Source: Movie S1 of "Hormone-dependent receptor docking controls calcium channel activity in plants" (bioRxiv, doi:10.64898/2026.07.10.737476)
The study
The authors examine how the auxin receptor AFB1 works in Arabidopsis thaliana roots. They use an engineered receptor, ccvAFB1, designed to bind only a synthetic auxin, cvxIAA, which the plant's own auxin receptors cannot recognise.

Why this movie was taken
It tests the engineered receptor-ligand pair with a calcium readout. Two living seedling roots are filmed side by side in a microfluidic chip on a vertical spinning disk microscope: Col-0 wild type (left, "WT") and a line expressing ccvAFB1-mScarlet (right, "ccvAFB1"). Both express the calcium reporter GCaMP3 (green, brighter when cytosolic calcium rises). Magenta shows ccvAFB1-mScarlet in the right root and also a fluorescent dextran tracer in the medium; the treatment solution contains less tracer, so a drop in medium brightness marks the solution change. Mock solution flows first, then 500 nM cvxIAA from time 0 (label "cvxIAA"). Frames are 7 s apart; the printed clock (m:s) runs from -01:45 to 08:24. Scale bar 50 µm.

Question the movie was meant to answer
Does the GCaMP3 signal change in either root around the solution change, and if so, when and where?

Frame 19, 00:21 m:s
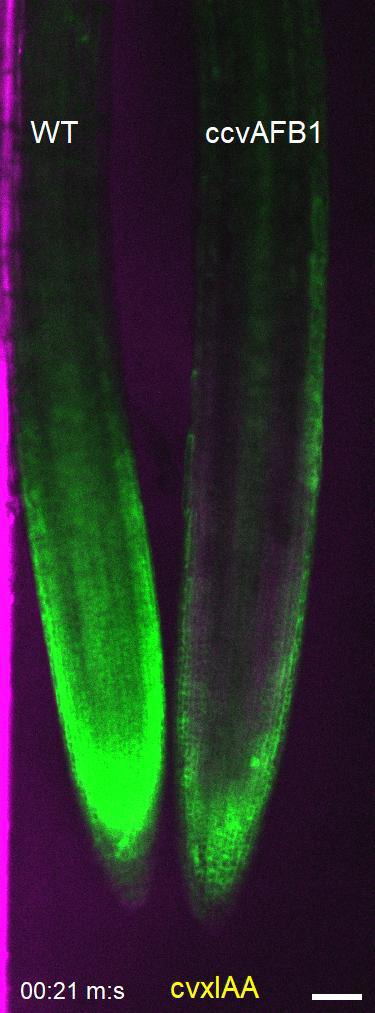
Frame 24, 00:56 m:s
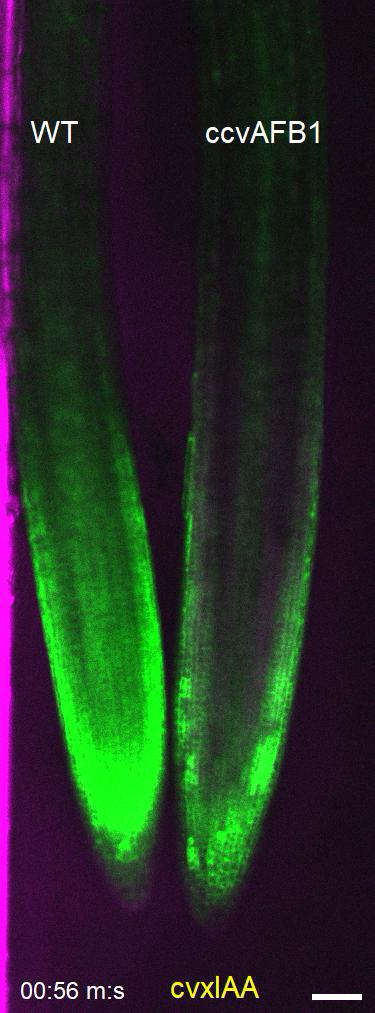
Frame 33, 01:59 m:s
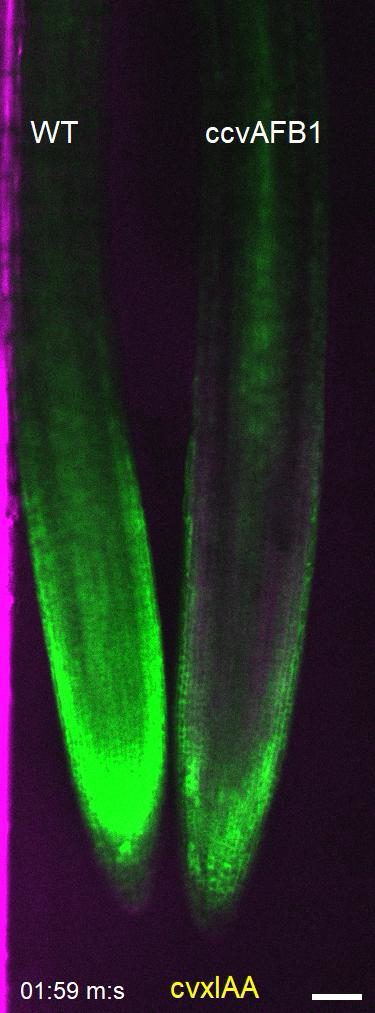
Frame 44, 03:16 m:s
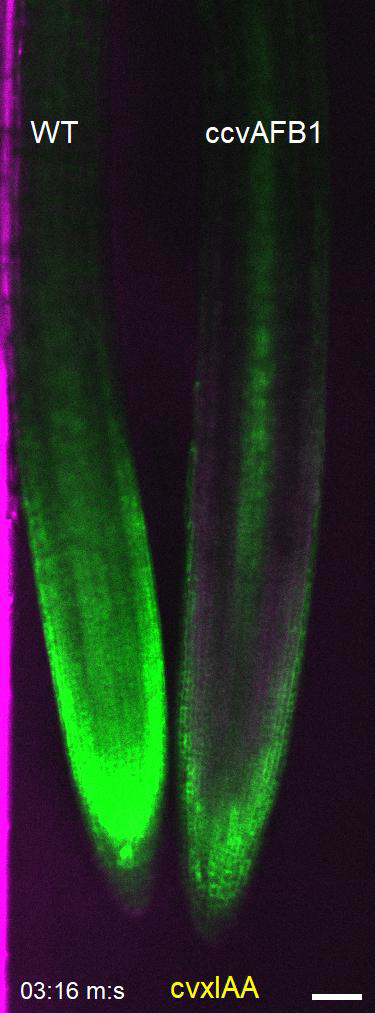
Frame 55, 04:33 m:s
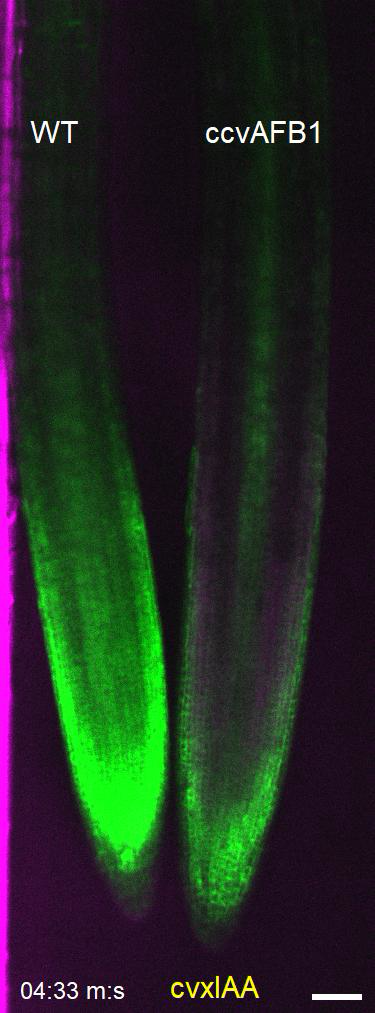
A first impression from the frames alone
A delayed calcium front runs tipward in the root core, slows and dies before the meristem. Seen: after the surface transient, GCaMP3 rises around the central strand and then within it. The signal extends tipward while older strand dims, and it is lost near the upper meristem. The earlier notes estimated 4-5 µm/s at first, then about 3 µm/s, then only a creep. Known: a tipward stele wave of 4.3 µm/s was reported after auxin was applied to root hairs (PMC5862985). Inference: cvxIAA is not recognised by native receptors, so a core wave of similar speed would suggest that AFB1-type signalling alone can start it. A steadily slowing front fits ligand diffusion or a graded inward delay better than a self-sustaining relay, which should keep its speed.

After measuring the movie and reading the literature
Calcium front runs tipward inside auxin-triggered roots
After a synthetic auxin switches on an engineered receptor, a delayed calcium rise in the root's core moves toward the tip with a leading edge at about 5 to 6 micrometres per second and stops about 0.25 to 0.35 mm from the tip, in 2 of 2 engineered roots and 0 of 2 wild-type neighbours; whether cells pass it on is untested.

What cannot be said comes first. The two movies contain no mock-to-mock switch, no local application of ligand, no blocked plasmodesmata and no tissue-restricted receptor. The cause of the front is therefore untested, and there is one root per receptor line.

What is seen is clear. In Movie S1 the root surface answers the ligand within seconds, which is what the authors measured. Roughly a minute later calcium rises in the root's core, in and around the central strand, and the rise moves toward the tip. I straightened the root and timed each layer. The strand's leading edge covers about 420 µm at 5.6-5.9 µm/s with 1-2 s of scatter, fades, and is lost 310-345 µm from the tip. In Movie S5, with a receptor mutated in its putative cyclase sites, the front runs at 5.3 µm/s and ends about 230-260 µm from the tip. So it is present in 2 of 2 receptor roots and absent from 2 of 2 wild-type neighbours. Focus, growth, bleed-through and the timing of the solution change do not explain it.

The first reader's steady slowing is only partly right. The leading edge scarcely slows, but later phases do in S1: peak times go from 8.9 to 4.1 µm/s and fit a square-root law slightly better than a line. S5's strand does not slow. Diffusion along the root is not supported by the leading edge, yet a distant source cannot be excluded.

Evidence on mechanism is divided. Distance along the root predicts core timing much better than local surface timing does in both roots, and in S1 the side whose surface fires first is not the side whose inner tissue fires first. Both favour axial spread. But in S5 the sides do match at 19 of 21 levels, and the tissue flanking the strand leads it on three of four flanks, which favours entry from outside. I put a cell-to-cell relay at about 45%, graded inward delay at 31% and spread or transport of the ligand at 21%.

The source paper quantifies epidermal cells and calls the response instantaneous; the core front is neither described nor plotted in what I read. The nearest known result is a tipward stele wave at a constant 4.3 µm/s after IAA injection into one root hair. This is a new case of that kind. What remains new is that AFB1-type input can start it and that its end near the meristem is visible.

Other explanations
1) Graded inward delay (each level responds to ligand or signal entering from its own side, later nearer the tip), about 31%. For: bath application; surface-to-core lag grows smoothly, 70 to 116 s in S1 and 91 to 161 s in S5; flank lead in 3 of 4 flanks; S5 side order. Against: S1 side order is opposite to that expected; needs a graded barrier that happens to give near-linear timing. The growing lag itself does not discriminate, since a relay gives it too.
2) Tipward transport or spread of cvxIAA in the stele, each cell responding on arrival, about 21%. For: auxin transport can reach such speeds (PMC5862985 says so for 1.56 cm/h); stop near the meristem; slowing of S1 peak times. Against: no evidence here that cvxIAA is carried. For pure diffusion in S1 half-rise, rms is 4.6 s with origin y=150, 2.8 at y=0, 1.8 at y=-300, against 1.8 for a line; in S5 4.6-5.9 against 4.0. Near origins fit worse; distant ones are indistinguishable.
3) Artefact (drift, focus, stray surface light, solution switch, display scaling), about 3%. Against: WT cores flat, red channel flat, surface signal already decaying, repeat in S5.
4) Simultaneous core rise with graded amplitude, under 1%: quarter-, half- and three-quarter-rise times all move tipward.

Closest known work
Nearest: PMC5862985 (Dindas 2018; opened). IAA injected into one root hair gives a Ca2+ wave crossing the root at 0.5 cm/h (1.4 µm/s), then tipward in the stele at constant 1.56 cm/h (4.3 µm/s), n=8; auxinole blocks auxin-induced Ca2+ signalling; IAA-triggered Ca2+ influx is impaired in tir1afb2afb3 and absent in cngc14. Same: inward lag, then tipward stele signal of similar speed. Different: bath application, orthogonal ligand, AFB1-type receptor. Left as new: that AFB1-type input can start such a signal (also with mutated AC/GC sites), and the visible end point near the meristem.
PMC6650080 (CMI1; opened): bath NAA raises Ca2+ in vasculature, WT maximum at 120 s; no front or speed in the passages read.
PMC10286661 (eATP, GCaMP3; opened): apex-started wave that diminishes sub-apically; different stimulus and apparently opposite direction.
PMC10414970 (AUX1-AFB1-CNGC14 surface pH; opened): no stele wave in the passages read.
PMC7048394 and PMC10264606 seen only as search hits.

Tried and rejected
Square-root law with a near origin: worse than a line for S1 quarter-, half- and three-quarter-rise and all S5 strand measures; BETTER than a line for S1 peak times (strand 5.0 v 5.9 s, flanks 4.1 v 6.8 s); not separable with a far origin.
First S5 fit (3.5 µm/s, strong curvature, accelerating): in the oldest tissue the detector caught the early surface transient; refitted for y>=290 and later frames. This is a chosen range. S5 flank fits remain poor (second halves 7.6-20 µm/s) and S5 peak times are scattered (rms 13 s).
Left-flank points below y=530 (S1) and from y=690 (S5) in a check had the same early-signal error; a check uses a later window.
My earlier statement that flanks lead the strand throughout was too broad: it fails for the S5 left flank (11 of 21).
A shootward branch above y=100 in S1: no clear order; the label hides about y=110-160.
WT core at y=50 in S1 showed a 0.107 detrended bump at 210 s, outside the tested range and not ordered in time.

